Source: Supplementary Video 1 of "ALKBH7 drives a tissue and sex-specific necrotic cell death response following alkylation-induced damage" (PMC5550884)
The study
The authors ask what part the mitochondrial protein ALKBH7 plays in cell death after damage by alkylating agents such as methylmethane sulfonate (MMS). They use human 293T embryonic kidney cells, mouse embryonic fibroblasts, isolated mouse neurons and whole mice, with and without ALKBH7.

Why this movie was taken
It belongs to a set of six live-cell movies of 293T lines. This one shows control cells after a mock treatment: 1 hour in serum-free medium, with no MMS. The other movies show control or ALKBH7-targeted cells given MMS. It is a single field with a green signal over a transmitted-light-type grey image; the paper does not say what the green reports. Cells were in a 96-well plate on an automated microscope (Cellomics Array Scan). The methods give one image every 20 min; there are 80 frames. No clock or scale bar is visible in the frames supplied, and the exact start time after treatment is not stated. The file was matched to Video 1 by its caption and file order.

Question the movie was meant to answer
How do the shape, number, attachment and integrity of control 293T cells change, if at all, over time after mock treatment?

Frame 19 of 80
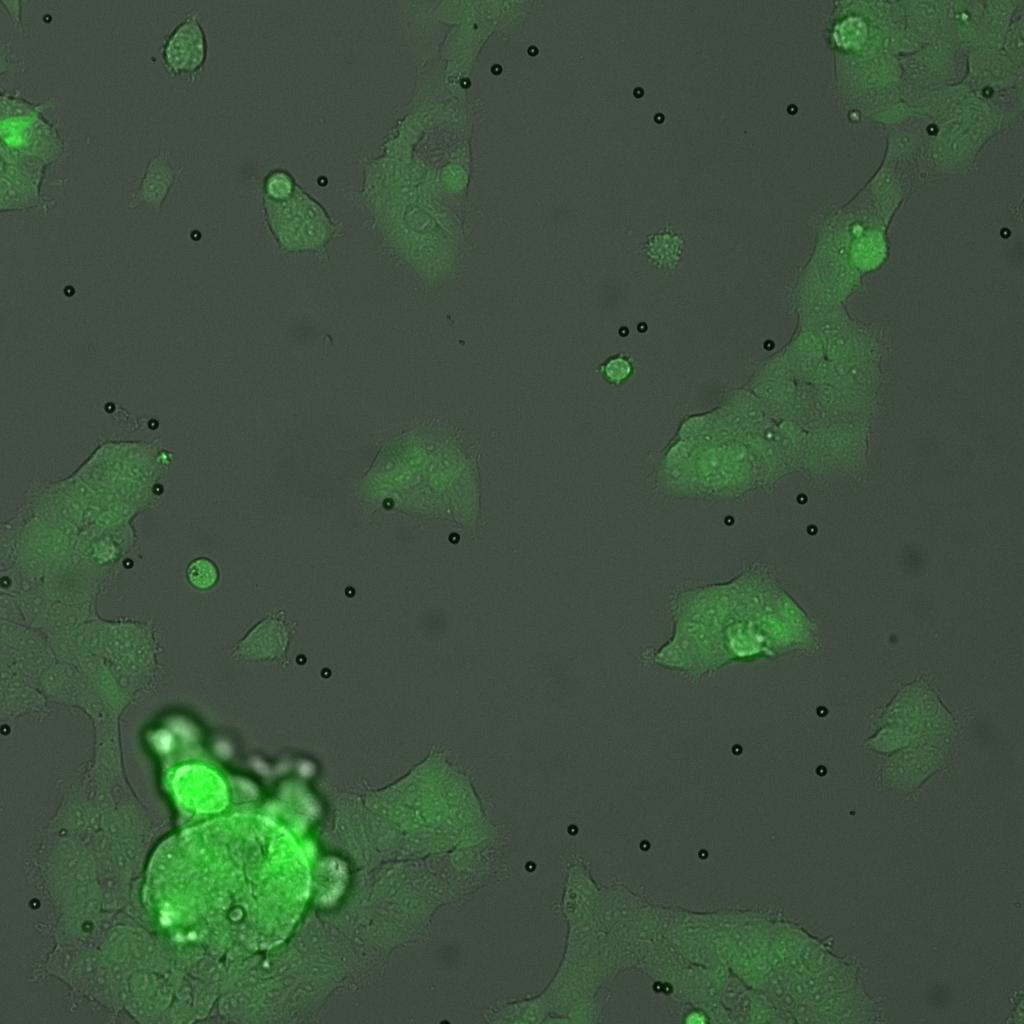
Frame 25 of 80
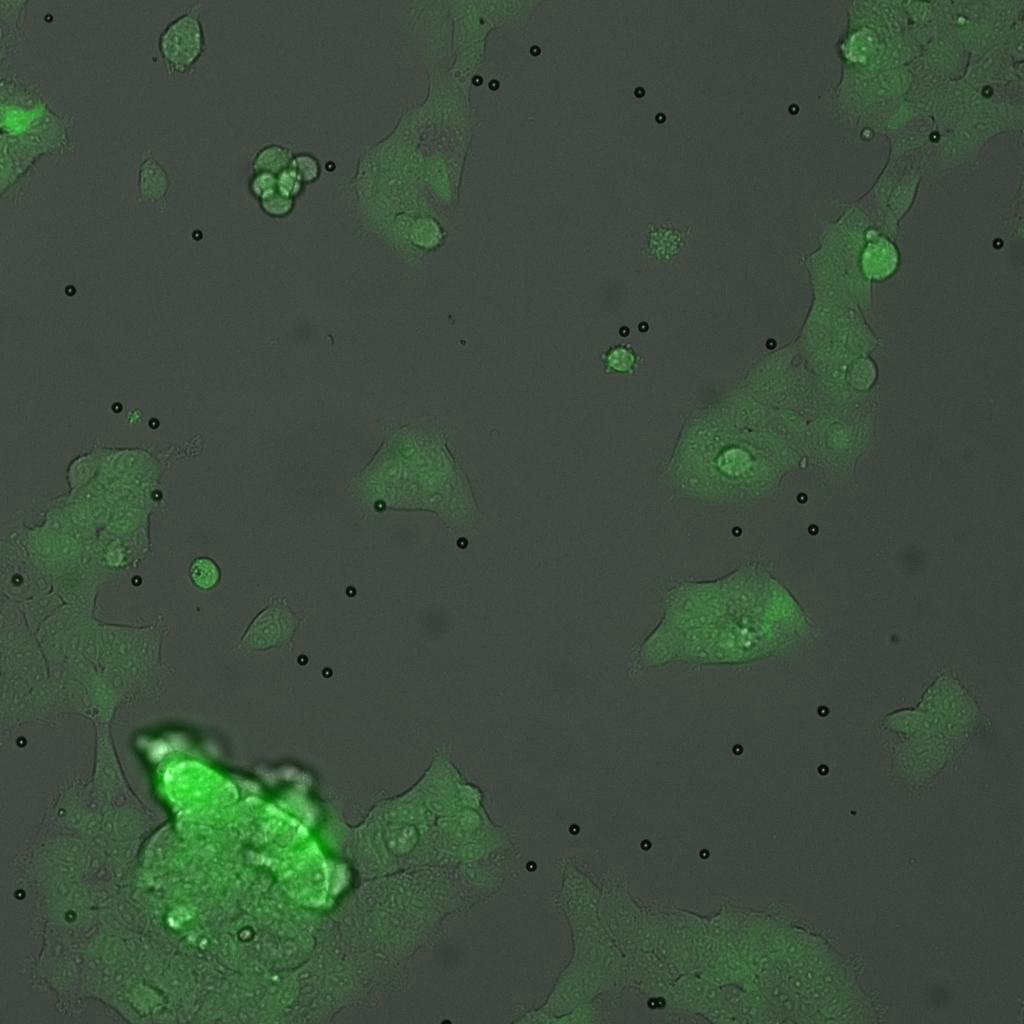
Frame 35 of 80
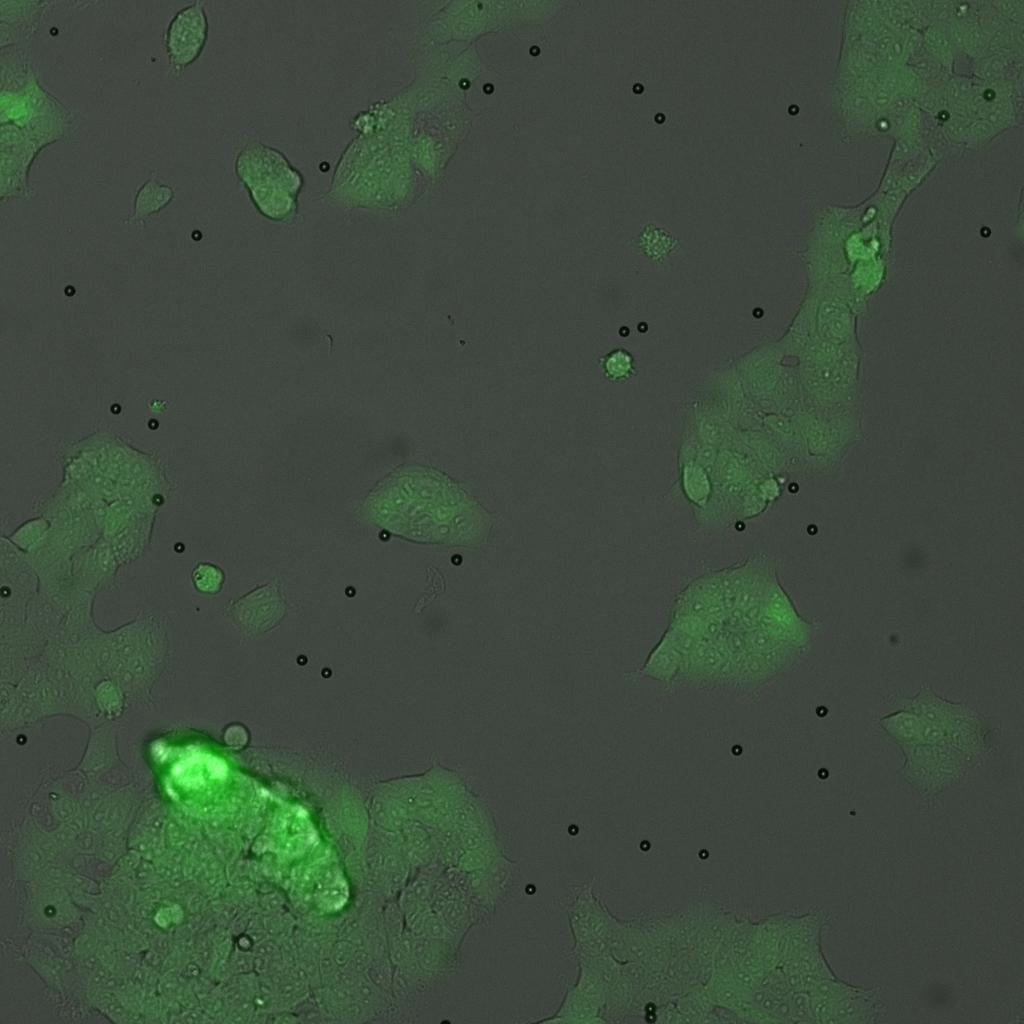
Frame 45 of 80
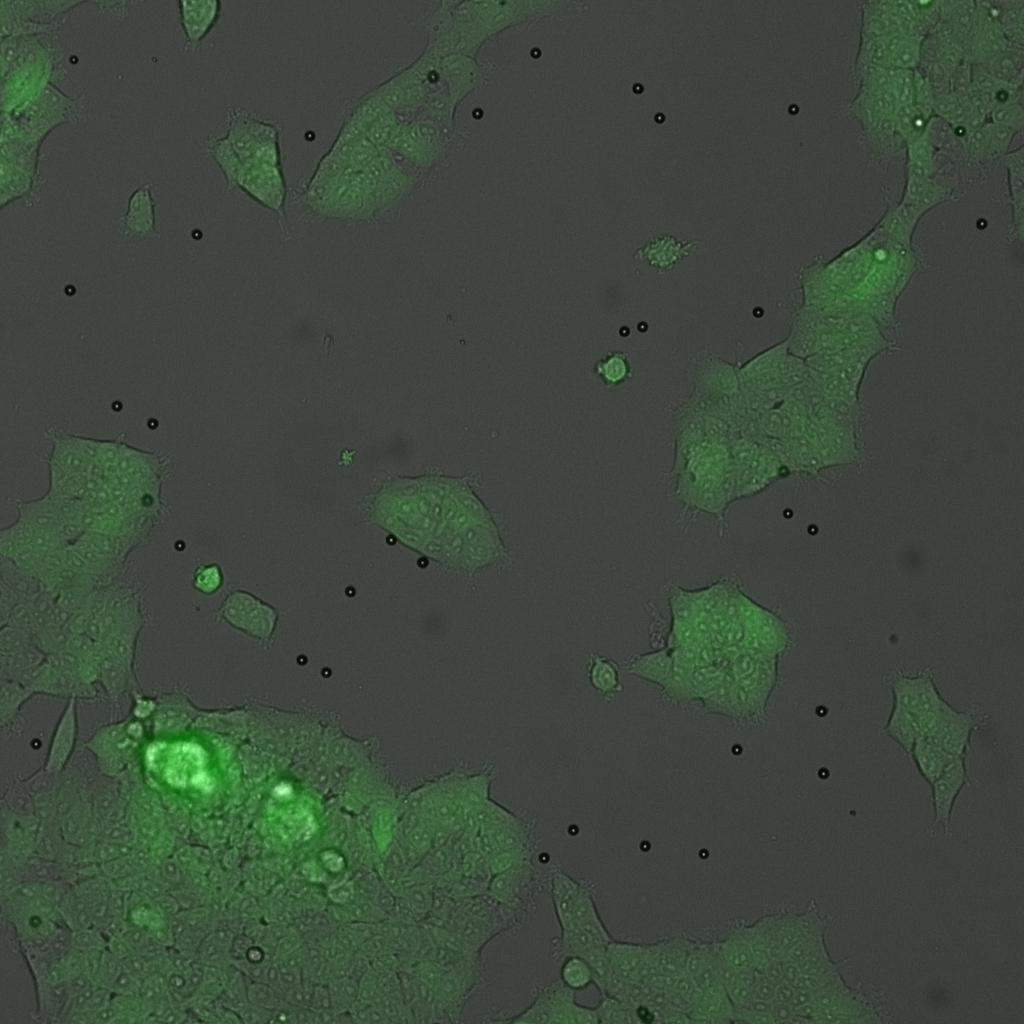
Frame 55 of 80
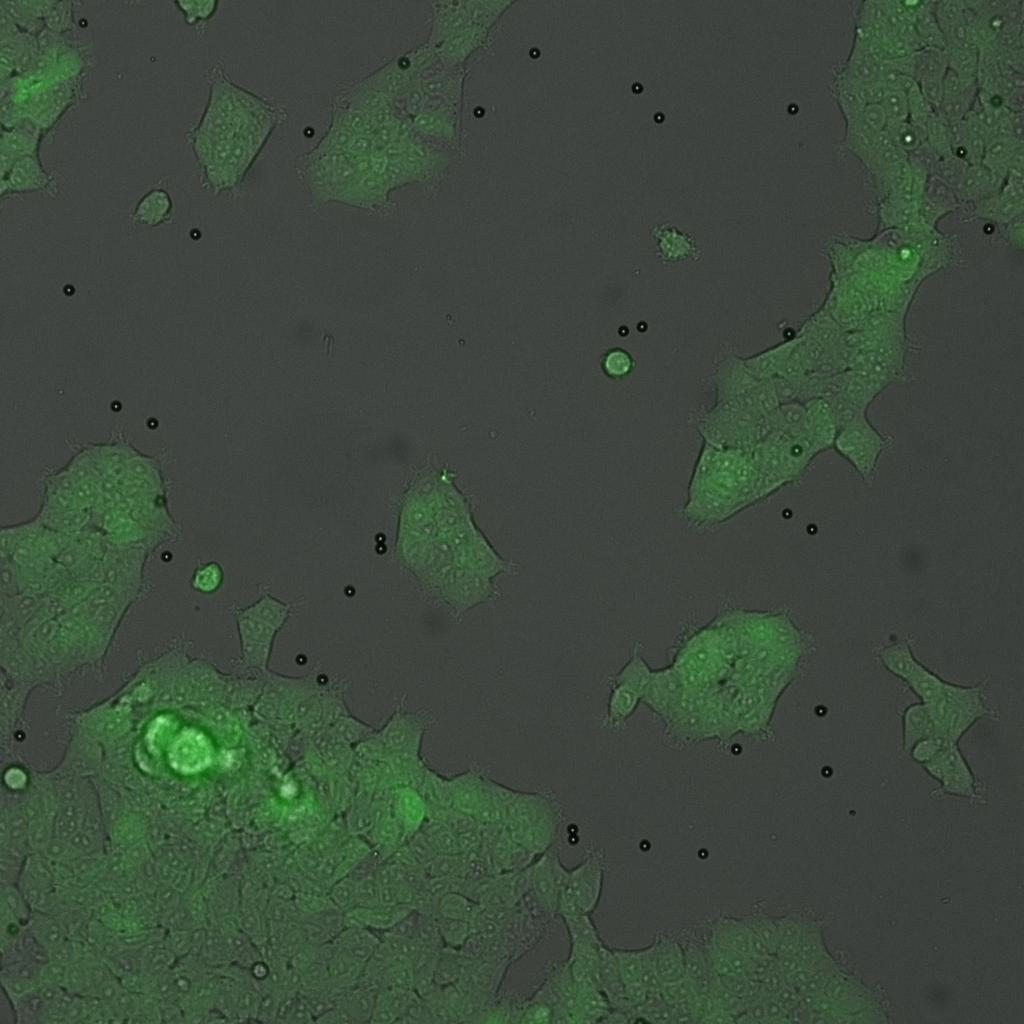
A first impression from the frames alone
A whole small island rounds up together and later re-spreads. Frames: the island is still flat and angular at 23, is a cluster of smooth spheres at 25, stays balled to about 32, is one compact body by 34-35 and is angular again by 45. No other island does this. Established: death-related rounding does not usually reverse, and mitotic rounding is normally single-cell. Inference: neighbours may share a contraction or detachment signal, perhaps by calcium, gap junctions, a mechanical pull or cytoplasmic continuity, triggered after one cell's division. It is a warning that group rounding alone cannot score alkylation death.

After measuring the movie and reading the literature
Balled-up island is mostly neighbouring cells dividing together
A small group of untreated kidney cells balled up together and flattened again, and at least three of its five round bodies were seen to divide within about an hour of each other, so most of the event is ordinary cell division.

First, what could not be shown: there is no chromatin label, two of the five round bodies were not seen to divide, nuclei could not be counted afterwards, and the cause of the close timing is untested. This is one island in one mock movie.

The first reader saw a small island of mock-treated 293T cells ball up and spread again, and suggested that neighbours shared a contraction or detachment signal. The shape change is real. One cell at the top rounds from frame 12 and divides at frame 20, leaving two small daughters. The rest of the sheet is flat at 23. At 24 the island is five round bodies; area falls from 4191 to 3555 pixels and its centre shifts about 16 pixels. It is not a jolt: field shift is a pixel or less and free beads move as usual, although focus softens slightly.

Three of the five bodies then divide. The right bright sphere carries a straight dark bar at frames 26-28, with contrast 32-40 against a maximum of 12.9 in 25 interphase patches; it blebs and splits at 30. The left bright sphere splits at 28, its halves linked by a thin bridge at 29. The right faint sphere blebs at 28 and is two bodies at 29. The plate test was clear only in the first; a visible plate next door scored just 14.6, so the other two rest on seeing them split. The island flattens and is angular by 45.

The other two bodies are less certain. The sheet seems to hold about four cells beside the two daughters. The flattened top-left body may be those daughters, and the bottom one a fourth cell that rounded without a visible division. It may have been pulled in, may have divided unseen, or may be a daughter. This is the only room left for the reader's idea.

Other single cells nearby round, split and re-spread in the same hours. In Video 4 three adjacent cells divide within about seven frames. Whole-island balling was found in none of five other movies, sampled coarsely, nor in the one other small island followed here. MMS-treated controls show lasting blebbing instead.

Related human cells often have similar cycle times, and small human colonies show bursts of synchronous mitoses. Kinship is therefore the obvious candidate, but chance is not excluded.

The paper mentions none of this in the passages read, and measures 293T viability by propidium iodide flow cytometry. Rounding alone is a poor death score, as is familiar; no intercellular signal is needed for the three dividing bodies.

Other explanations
(a) Shared signal (calcium, gap junctions, cytoplasmic continuity) rounding non-mitotic neighbours: predicts re-spreading without division; 3 of 5 bodies divide. About 4% as main cause; not excluded for the other two bodies, and no reporter exists to test it. (b) Mechanical: when most cells of a tiny island lose adhesion, the rest are pulled in. Fits the bottom and top-left bodies and the centroid shift, but a pull was not measured; about 50% as a secondary contribution, about 4% as the sole cause. (c) Flow, stage or focus disturbance: beads and registration are ordinary; about 2%. (d) Reversed apoptosis or blebbing: blebs appear with splitting at 28 and 30, green does not drop, the island re-spreads; about 2%. (e) On timing only: chance coincidence of unrelated mitoses, in a field with many mitoses at frames 27-35. Not excluded; no chance probability was calculated.

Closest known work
Nearest opened: PMC13473582 (passages): human marrow stromal colonies show bursts of synchronous mitoses, including four cousins, strongest in early generations. Same: close-timed divisions in a small colony. Differs: primary cells with traced lineage; whole-island rounding not discussed in the passages read. PMC7018508 (passages): cycle lengths in human neuroblastoma lineages correlate out to second cousins. PMC6303304 (passages): leukaemia sister cells, cycle duration r = 0.85, mean difference 2.3 h. PMC10165398 (passages): HeLa; mitotic rounding and rounding by partial detachment look alike; relevant to rival b. PMC4696517, PMC5505699: search results only, not opened. Left as new: only the undivided one or two bodies rounding with dividing neighbours, unproved.

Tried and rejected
First bead detector too loose (hundreds of hits), replaced by a dark-ring detector. First plate-contrast script returned nothing, rerun smaller. Plate contrast succeeds clearly in 1 of 3 dividing bodies; in the positive control, a single mitosis next door with a visible plate, it gives only 6.2, 14.6 and 12.0 at frames 31-33, so it is an insensitive test and the other two mitoses rest on seeing them split. Nuclear count after the event failed: nuclei overlap. Green brightness per body was blocky from compression and did not identify cells; one sampling point there (frame 19, 10.4) missed the cell and is not used. Chance probability of the synchrony not calculated.

